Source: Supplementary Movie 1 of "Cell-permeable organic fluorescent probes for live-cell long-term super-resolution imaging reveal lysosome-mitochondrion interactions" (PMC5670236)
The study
The authors make dye-labelled probes for lysosomes, each joining a cell-penetrating peptide, an epoxysuccinyl group that binds cysteine cathepsins covalently, and a fluorescent dye. They test the probes in living cultured human osteosarcoma cells (U2OS) by structured illumination microscopy (SIM).

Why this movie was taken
To try one probe, Lysosome-565 (dye Atto 565), for following lysosomes over time. Cells were stained for 30 min, then kept in growth medium for 4 h before imaging; no other treatment is stated for this movie. One panel, one channel: the signal is Lysosome-565, shown dark red to yellow-white, apparently with increasing brightness. Each SIM frame is reconstructed from nine raw images taken over 270 ms, so fast motion within that time can create false fine patterns inside lysosomes. Frames are 6 s apart; the printed clock (min:s) runs from 00:00 to 02:18, frames 00 to 23. Scale bar 1 µm.

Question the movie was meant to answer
How do individual lysosomes move, change shape and behave towards their neighbours over about two minutes?

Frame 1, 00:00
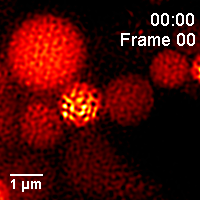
Lysosomes are the acidic, membrane-bound compartments where a U2OS cell digests material delivered by endocytosis and autophagy, using hydrolases that include cysteine cathepsins. They are known to travel along microtubules on kinesin and dynein, and to exchange contents by brief "kiss-and-run" contacts or by full fusion, balanced by fission and tubulation. Lysosome-565 binds cathepsins covalently, so its signal should report probe held in the lumen rather than the limiting membrane. The movie asks whether these organelles move, deform, or share contents with neighbours over two minutes.

At the start, several rounded lysosomes sit crowded together, ranging from just over 1 µm to about 2.3 µm across. That is large for lysosomes, perhaps reflecting earlier fusion or, as a guess, undigested material building up while the probe inhibits cathepsins. Their loads differ sharply: a compact, intensely labelled lysosome lies against the largest one and close to a much dimmer neighbour, so these lumens have evidently not equalised their contents. Hazy signal beneath them probably comes from lysosomes out of focus. The bright lysosome's strong internal mottling may be a reconstruction artefact of motion, so I would not read it as internal compartments. Close apposition alone does not show fusion.

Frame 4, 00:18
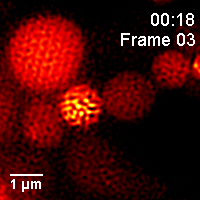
The lysosomes mostly hold their places over these 18 s, jostling locally rather than travelling. The dim lysosome beside the brightest one shifts by only about 0.1 µm, and the largest stays where it was. In other cells motors carry lysosomes at about 0.6 µm per second, and swelling them slows their diffusion but not this active transport (PMC3908945). Large size could therefore damp the jostling, but the lack of travel more probably means that motors are not engaged, or that crowding or tethers hold these lysosomes; the movie cannot separate these.

Contact is not producing lasting sharing: the compact lysosome keeps its much stronger Lysosome-565 signal. The dim lysosome on its other side does change briefly, with a brighter patch and about 15% more signal at 00:06 and 00:12, but it is back to its starting level at 00:18. Material moving within it explains this better than transfer, which should have left it brighter. Fusion should mix soluble probe-bound cathepsins quickly, so the lumens probably remain separate. The compact lysosome's internal pattern differs at each time point while its outline stays round, which strengthens the case against fixed internal compartments; moving contents or motion during SIM acquisition could both contribute.

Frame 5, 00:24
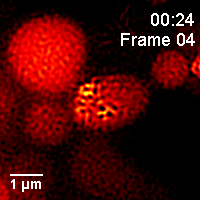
The compact lysosome and its dim neighbour have probably begun to fuse. Within 6 s, the two separate round bodies are replaced by one egg-shaped outline about 2.3 µm long. The compact lysosome's signal has moved roughly 0.4 µm toward the neighbour, whose far edge has drawn in by about 0.2 µm, and the dark gap between them is gone. The former neighbour's side looks brighter than before while the strongest Lysosome-565 signal stays at the other end, as expected if probe-bound cathepsins are spreading through a newly opened connection but have not yet mixed.

In other cells, HOPS tethers lysosomes and SNAREs drive their membranes together; once a pore widens, membrane tension would pull the pair toward a sphere. The alternative is one lysosome sliding over the other, giving overlap in projection. Lasting rounding and evening of signal would favour fusion; separation with unequal loads would not. The fine bright-and-dark pattern may reflect contents moving during acquisition. The largest lysosome is not visibly involved.

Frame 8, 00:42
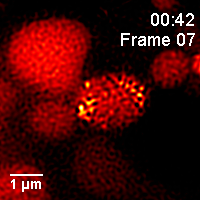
The compact lysosome and its former neighbour now behave as one organelle, which strengthens the case for fusion. They have shared a single outline for 18 s, and the strongest Lysosome-565 signal, first confined to the compact lysosome's end, reached the former neighbour's side within 6 s and now marks both ends over a more even background. The former neighbour's side stays nearly twice as bright as it was when separate. Simple overlap would have kept the bright load on one side. The body has shortened from about 2.3 to 2.1 µm but remains oval, so rounding is incomplete; crowding or attachments may hold it out of shape.

A freely soluble cathepsin should spread across 2 µm within seconds, so the shifting bright patches suggest that some probe sits on slower, mobile aggregates or internal vesicles. Their dark-flanked detail is probably SIM motion artefact.

The neighbours rearrange around the fused organelle. The dim lysosome on the compact one's other side shifts about 0.3 µm toward the space it vacated. The largest lysosome becomes lopsided from 00:36 and by 00:42 narrows toward the fused organelle, consistent with a soft membrane being pushed or pulled. It keeps its own outline and fades only about 5%, much like the others and as bleaching would give, so nothing shows it joining.

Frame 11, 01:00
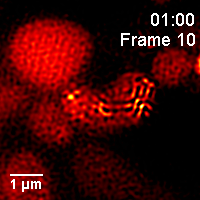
The joined lysosome is being drawn out rather than rounding up: its length grows from about 2.1 to 2.8 µm in steady steps over 18 s. One end pushes in between the largest lysosome and the dim one next to it, while the other advances toward the small dim neighbour. By 01:00 it is bent, with a narrower arm and a broader lobe. Membrane tension alone should shorten it, so motors pulling opposite ends along microtubules, or squeezing by neighbours, probably supply the force.

Bright Lysosome-565 patches persist at both ends with continuous signal between, which still favours shared contents. The stretching does reopen alternatives, however: early fission after temporary fusion, or two overlapping lysosomes sliding apart. The expectation of steady rounding was too simple. The dent along one side could mark a starting constriction or just bending, and the parallel stripes are probably motion artefact.

The largest lysosome deforms further before it begins to relax. At 00:48 it is flattened, nearly a fifth longer than wide, with a point toward the fused organelle; by 01:00 the point has softened but it is still about a tenth longer than wide. A soft membrane pushed or pulled by moving neighbours would behave this way.

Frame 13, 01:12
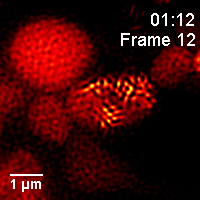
The joined lysosome pinches and then recovers, so if fission was starting, it was not completed. By 01:06 the bent body has become a dumbbell nearly 3 µm long, with two lobes joined by a dimmer, narrower waist. Six seconds later the waist has filled out, and the body is shorter (about 2.6 µm) and broader. The pull or squeeze on its ends probably eased, letting membrane tension draw the lobes back together.

Lysosome-565-rich patches, at opposite ends in the dumbbell, now lie in the middle and along the side facing the largest lysosome, while the end tucked between that lysosome and its dim neighbour has dimmed. Probe-bound material moving through a connected lumen would explain this. Two separate lysosomes meeting again, with their loads overlapping in projection, remain possible; the lattice-like detail is probably motion artefact.

The largest lysosome has lost its point but is still about a tenth longer than wide, so it relaxes more slowly than the waist refills. The small dim neighbour stays dim despite lying close to the moving end, so neither visibly gains contents.

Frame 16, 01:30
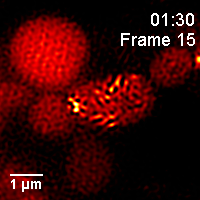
The joined lysosome has stayed whole since its near-division, so fusion remains the better reading. By 01:18 its waist is gone and it forms a plump oval about 2.4 µm long. Over the next 12 s it lengthens again, only to about 2.6 µm, tapering toward the dim lysosome beneath the largest one. Membrane tension probably rounds it while motors or neighbours keep tugging.

Lysosome-565 now seems to have two pools: a fairly even signal filling the body, as expected of mixed soluble cathepsins, and a few dense patches that keep changing place. At 01:24 a compact, very intense spot appears at the tapered end, reversing that end's earlier dimming, and is still there at 01:30. It is probably a probe-rich aggregate or internal vesicle lodged in the narrow end, although a small separate lysosome docked there would look the same. The dim lysosome touching that end does not brighten, so no transfer is evident.

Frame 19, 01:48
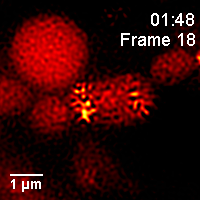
The joined lysosome relaxes without fully rounding. By 01:36 its tapered end has filled out to a blunt face about 1.3 µm wide, and the body then stays a broad oval, roughly 2.4 to 2.6 µm long with no waist. Membrane tension has probably regained some ground, with crowding or attachments keeping it elongated. Staying whole for over a minute since first merging fits fusion better than chance overlap.

The contents are much more restless than the outline, yet they are not spread evenly. The intense spot at the formerly tapered end gives way to a broad bright area there, then to patches along both flanks and mid-body at 01:42, and to patches at both ends by 01:48. Through these changes that end keeps much of the most intense Lysosome-565: nearly all of it at 01:36 and 01:48, about half at 01:42. One compact aggregate or docked lysosome does not explain this spreading by itself; several probe-rich particles drifting through a fluid lumen, many of them lingering at this end, would. Individual patches cannot be tracked, and motion distorts their fine shape.

The largest lysosome holds its place and is almost round again. It fades slightly, as bleaching would give, and the dim neighbours show no lasting gain, so contact still brings no visible sharing.

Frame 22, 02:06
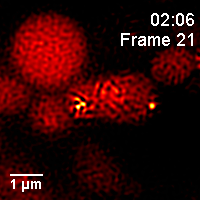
The joined lysosome keeps its single outline, about 2.5 to 2.7 µm long, but ends slightly pear-shaped, narrowing again toward the dim lysosome. It still neither rounds up nor divides, so membrane tension probably remains balanced by attachments or crowding.

The Lysosome-565-rich material behaves differently at the two ends. The narrow end stays bright throughout these 18 s, strengthening the idea that aggregates or internal vesicles are held there, perhaps by the confined space. In the broad end, bright patches shift from the tip to one flank, then to the opposite flank and tip within 12 s, consistent with particles drifting through a fluid lumen.

By 02:06 an intense, compact spot about 0.2 µm across sits at the broad end's edge. Its clean shape suggests it was nearly still during acquisition: probably a particle against the membrane, though a budding vesicle or a small docked lysosome would look alike. The dim and largest lysosomes gain no visible signal.

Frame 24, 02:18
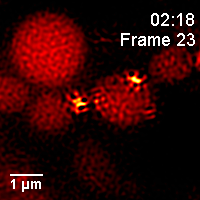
The joined lysosome has probably divided. By 02:12 its bright narrow end is a separate body about 0.6 µm across, beside the dim lysosome, with a dark gap of about 0.3 µm where Lysosome-565 signal was continuous 6 s earlier. The remainder springs into a nearly round body about 1.7 µm wide, as expected if cutting a neck releases tension. In other work, motors supply tension that supports endosome fission (PMC4021352), and in U2OS cells ER-linked actin marks lysosomal fission sites (PMC11245118); neither is visible here.

The daughters inherit unequal loads: the small one, a few per cent of the volume, carries very roughly a sixth of the signal, while the larger keeps the evener pool and a few mobile patches. Neither matches an original partner. The small body is half the compact lysosome's width, and the larger one, allowing for bleaching, holds over twice the dim partner's signal. This argues strongly against overlapping lysosomes simply sliding apart and for mixed contents. A small lysosome docked at the narrow end could still have detached instead, and a faint tubule may persist.

By 02:18 the larger body bulges back and the gap nearly closes. A thin bridge of signal, about two-thirds as bright as the larger body's even pool, now spans part of it beside a dark notch. This could be renewed contact, blur between two touching bodies, or a remaining neck, so neither refusion nor lasting separation is shown. The intense edge spot has left its place, suggesting a mobile particle. The largest lysosome remains uninvolved.

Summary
Lysosomes digest cargo and trade contents by fusing and dividing. Lysosome-565, bound to cathepsins, reports what their lumens hold. Until 00:18 crowded lysosomes with very unequal loads only jostled. By 00:24 a compact, heavily labelled lysosome had probably fused with a dim neighbour. One outline replaced two, by 00:30 intense label had reached the former neighbour's side, and a nearby dim lysosome shifted toward the vacated space. The joined body did not round up: it stretched to nearly 3 µm, formed a waist at 01:06, recovered by 01:12, and stayed mostly oval until 02:06. Membrane tension was presumably opposed by motors, attachments or crowding. Its lumen seemed to hold an even pool plus moving probe-rich particles, much of the brightest material lying toward one end from 01:24. By 02:12 a bright body about 0.6 µm across had separated from that end, probably by fission, leaving a nearly round remainder. At 02:18 the gap had nearly closed, with a thin bridge of signal. The largest lysosome deformed and slowly recovered. All lysosomes faded, the largest by about 30%, as bleaching would give, and no other showed clear transfer.

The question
Partly answered. Most lysosomes stay confined, shifting by tenths of a micrometre rather than travelling, and they are soft: the largest becomes lopsided from 00:36, is most flattened at 00:48 (nearly a fifth longer than wide), and is nearly round again only by about 01:24. One pair probably fuses (00:18 to 00:24), shares an outline for about 100 s while stretching and pinching (01:06 to 01:12), then probably divides (02:06 to 02:12). Neither product matches an original partner in size and load, which favours real mixing over sliding overlap. Other contacts bring no lasting sharing, so touching alone is not enough. Without a membrane marker, axial view or faster imaging, docking, a remaining tubule or rejoining at 02:18 cannot be excluded. The movie shows no microtubules or motors, so the forces are inferred. It captures one such sequence in one small region.

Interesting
Fusion may leave spare membrane. Two spheres about 1.25 and 1.45 µm wide have roughly 25% more surface than one sphere of their combined volume, while an oval 2.5 by 1.45 µm needs only about 5% extra. The joined body could therefore stay oval without being pulled, which qualifies my reliance on tension. Moderately sure; test with a LAMP1 membrane label, three-dimensional imaging and nocodazole.

Fusion seems selective. The compact lysosome touched the largest one at 00:00 yet merged with a different neighbour, perhaps through differences in SNAREs, HOPS or Arl8b, which recruits HOPS to human lysosomes (PMC4432227). Low confidence from one event; test by imaging tagged fusion factors over many contacts, with HOPS depleted.

This was not a kiss-and-run in which two partners trade contents and part unchanged. The bright narrow end carried very roughly a sixth of the signal away in a few per cent of the volume, so fission may sort probe-rich particles as well as divide membrane. Moderately sure of the unequal share, unsure of its cause: motion distorts SIM, and a docked lysosome could mimic it. Test with millisecond single-exposure imaging, FRAP and correlative electron microscopy.

